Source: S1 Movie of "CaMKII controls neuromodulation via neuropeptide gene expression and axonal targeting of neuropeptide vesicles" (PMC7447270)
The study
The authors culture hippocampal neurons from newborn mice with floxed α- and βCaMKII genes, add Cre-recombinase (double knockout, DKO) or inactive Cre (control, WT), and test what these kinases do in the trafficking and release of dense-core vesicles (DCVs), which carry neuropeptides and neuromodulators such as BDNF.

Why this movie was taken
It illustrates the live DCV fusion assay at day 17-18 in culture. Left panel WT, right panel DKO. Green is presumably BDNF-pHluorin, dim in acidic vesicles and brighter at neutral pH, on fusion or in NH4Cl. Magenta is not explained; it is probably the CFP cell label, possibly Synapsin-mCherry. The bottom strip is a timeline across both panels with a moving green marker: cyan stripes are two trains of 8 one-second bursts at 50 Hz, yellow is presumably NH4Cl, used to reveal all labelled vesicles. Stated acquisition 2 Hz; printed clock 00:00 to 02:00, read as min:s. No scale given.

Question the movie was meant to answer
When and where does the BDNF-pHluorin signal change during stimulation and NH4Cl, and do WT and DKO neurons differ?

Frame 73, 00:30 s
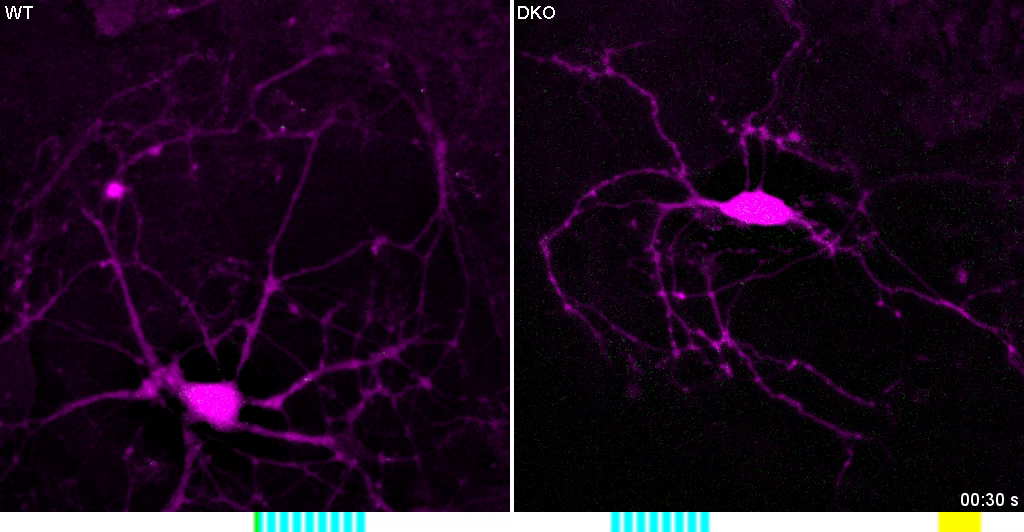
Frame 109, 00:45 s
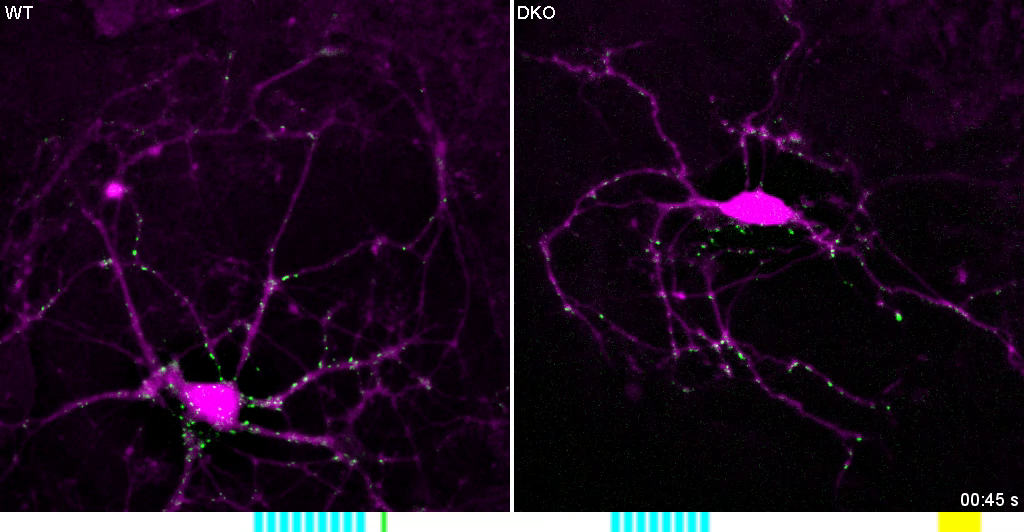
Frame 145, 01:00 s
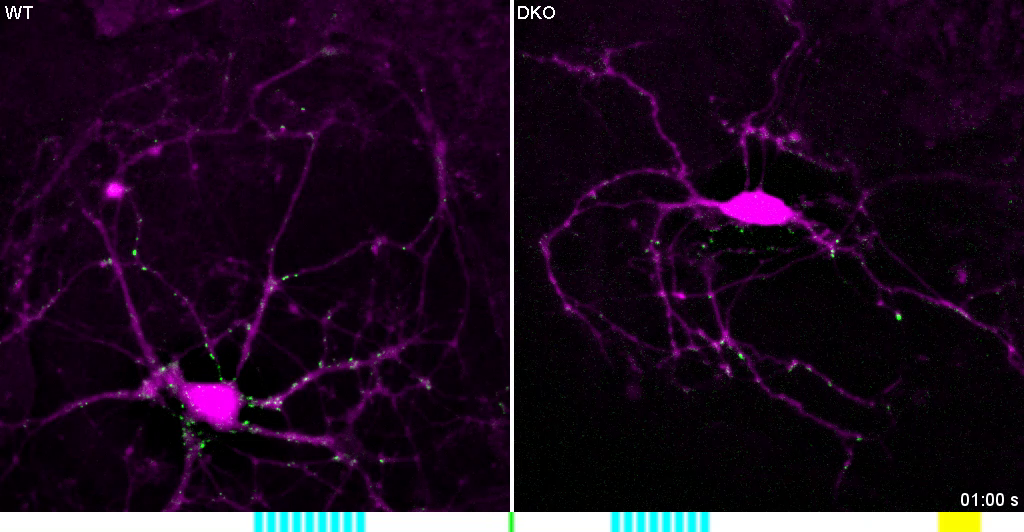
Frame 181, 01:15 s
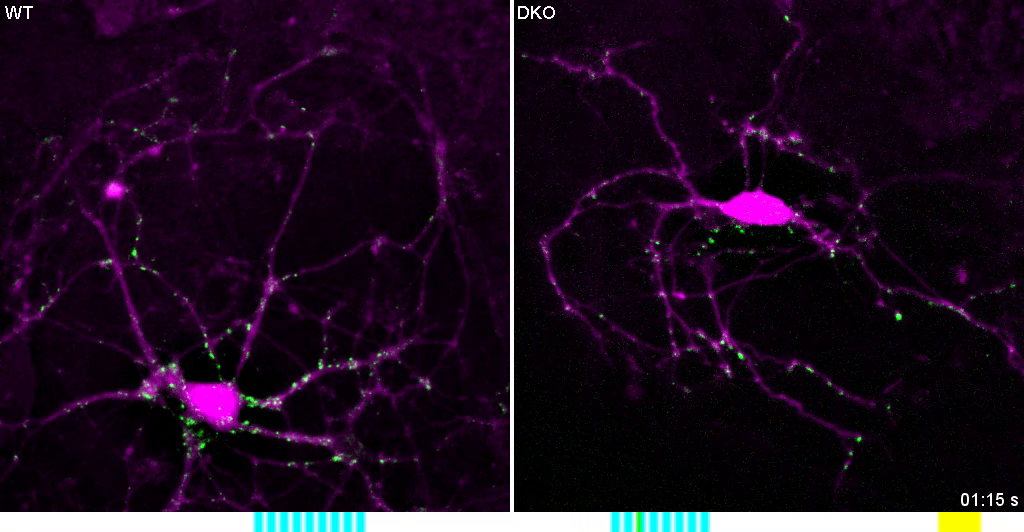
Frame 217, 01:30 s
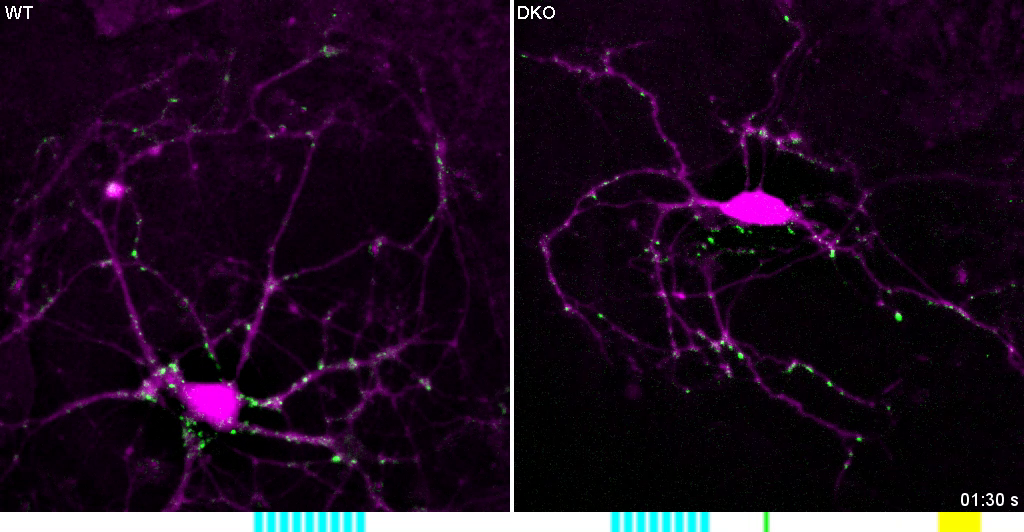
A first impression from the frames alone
The same sites brighten again in the second train, in both genotypes. Seen: sites lit at 30-43 s dim in place, then brighten again at 72-83 s. My notes put this at about three quarters of first-train sites in each cell. Inference: if sites were chosen at random from a large closed pool, so much reuse would be unlikely. The unfused store revealed by NH4Cl is far larger than the set of responding sites. Possible causes are vesicles that resealed and reopened, local hotspots (active zones or docked clusters), or several vesicles lying within one resolution spot. Reuse looks alike with and without α/β CaMKII, so any site memory would not need these kinases.

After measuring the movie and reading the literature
Second train relights release clusters, rarely same spot
In one normal and one kinase-lacking neuron stimulated twice, about two thirds of the spots that first released labelled BDNF brightened again, but usually about half a micrometre away and no more often at the exact same point than nearby vesicles would give by chance, which fits different vesicles of one small cluster fusing each time.

What cannot be tested comes first. The movie shows one neuron per genotype, has no active-zone marker and no acid pulse, and the other two movies lack two trains. Mechanism is therefore inferred.

The relighting is seen. The field barely moves, and 66% of 255 WT sites and 71% of 175 DKO sites lit in train one rise again in train two, against 1-4% in the rest interval. The fraction depends on the criterion, from about half for strong rises to about 80% for any clear rise, so 'three quarters' is fair. Dimming in between is partial.

Is this more than chance? Dense-core vesicles are clumped, and the chance of responding climbs steeply with local NH4Cl signal, so a uniform draw is the wrong null. With local, signal-weighted draws, peak matches within 1.5 px are no commoner than chance; within 2.5 px they still are (0.53 vs 0.45, 0.64 vs 0.52). First-train patches also respond more often than NH4Cl-matched silent neighbours (0.64 vs 0.28 WT, 0.62 vs 0.39 DKO). So a neighbourhood about a micrometre wide is favoured, beyond the vesicle content measured here, though NH4Cl saturates and matching is imperfect.

Is it the same vesicle or point? Among unsaturated reused sites the second rise lies within 0.5 px of the first in 14 of 142 (WT) and 15 of 88 (DKO). Local chance gives 13% and 18%; same-place refiring, injected from disjoint frames with measured amplitudes, gives 70 of 142 and 53 of 88. The usual displacement is about 0.4-0.55 µm. Exact reuse thus shows no excess in either cell. The limit is power: at half amplitude, injected refiring is recovered in only 15-20%, so weak reopening would be missed. Also against a simple account, coincidence between trains is slightly higher than between early and late fusions of the first train.

The best reading is that different vesicles of one cluster fuse in the two trains, some clusters being more competent. The first reader listed this possibility; strict site memory or reopening as the general cause is not supported. Similar reuse with and without α/β CaMKII is compatible with this movie but rests on two cells.

The paper already plots relighting lines in Fig 1E for both genotypes, without comment in the passages found, and places about 70% of events at synapses. The assay's protocol notes several events less than a pixel apart in synapse-dense regions, and synapses hold two to three vesicles. The finding is largely expected; the reuse number and position test are what is added.

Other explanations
1. Same vesicle reseals and reopens as the MAIN cause: 10%. For: partial dimming; coincidence in 14/142 and 15/88; half-amplitude refiring cannot be excluded by the position test. Against: coincidence no higher than local chance, median displacement 0.4-0.55 µm. Resealing itself is untested (no acid pulse). A minority contribution stays possible, about 15%.
2. Release-site memory at a finer scale than one bouton: 9%. For: patch-level and 2.5 px excess over null. Against: no excess at 1.5 px or 0.5 px. Competence at bouton scale (1 µm) is compatible with, and partly needed by, the best explanation.
3. Surface cargo brightening without fusion (pH, focus, display): 4%. Against: abrupt, train-locked, 1-4% at rest. Note that surviving surface signal itself shifts over 25 s (T1 site to residual median 0.49 and 0.54 px, only 37% and 27% of sites within 0.5 px), so even real same-place signal is not perfectly stable.
4. Drift, repeated frames or saturation: 2%. Drift at most 0.1 px. Saturation makes hollow T2 rings and was excluded in checks.
5. New vesicles arriving during the 30 s rest: 2% as main cause; not separable here.

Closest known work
Nearest: PMC7890040 (opened; STAR Protocols 2021, DCV-pHluorin protocol). It states that multiple DCV fusion events can be seen less than 1 px apart where synapse density is high or neurites cross. Same: assay and multi-event explanation. Left as new: a between-train reuse fraction and a position test against same-place and local-chance controls, in one cell per genotype.
PMC6187028 (opened; EMBO J 2018): 2-3 DCVs per synapse, 80% of fusion at axons, release probability 1-6%. Same: clustered store, small fusing fraction. Differs: no site reuse in the passages read.
PMC4341531 (opened; eLife 2015): stationary DCVs and CAPS-1 presence favour fusion at single synapses. Same: local competence. Differs: no repeat trains compared by site in the passages read.
PMC10357034 (opened; fly NMJ): kiss-and-run dominates and a vesicle can fuse again, the resealing rival. PMC4571301, cited there for repeated events, could not be opened.

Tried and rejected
Uniform-draw null: heavily beaten at 1.5 px (0.37 vs 0.28 WT, 0.48 vs 0.20 DKO) but ignores vesicle density. The first injection control (about 65% recovery) reused frames overlapping the reference and was too generous; replaced by disjoint frames (49% and 60%). My earlier suggestion that the 12-21% exact coincidences might be refiring is withdrawn: local chance gives 13% and 18%. Burst-timing memory: correlation 0.04 WT, 0.17 DKO. Genotype difference in reuse: none. WT-DKO difference in coincidence: matches their own nulls.

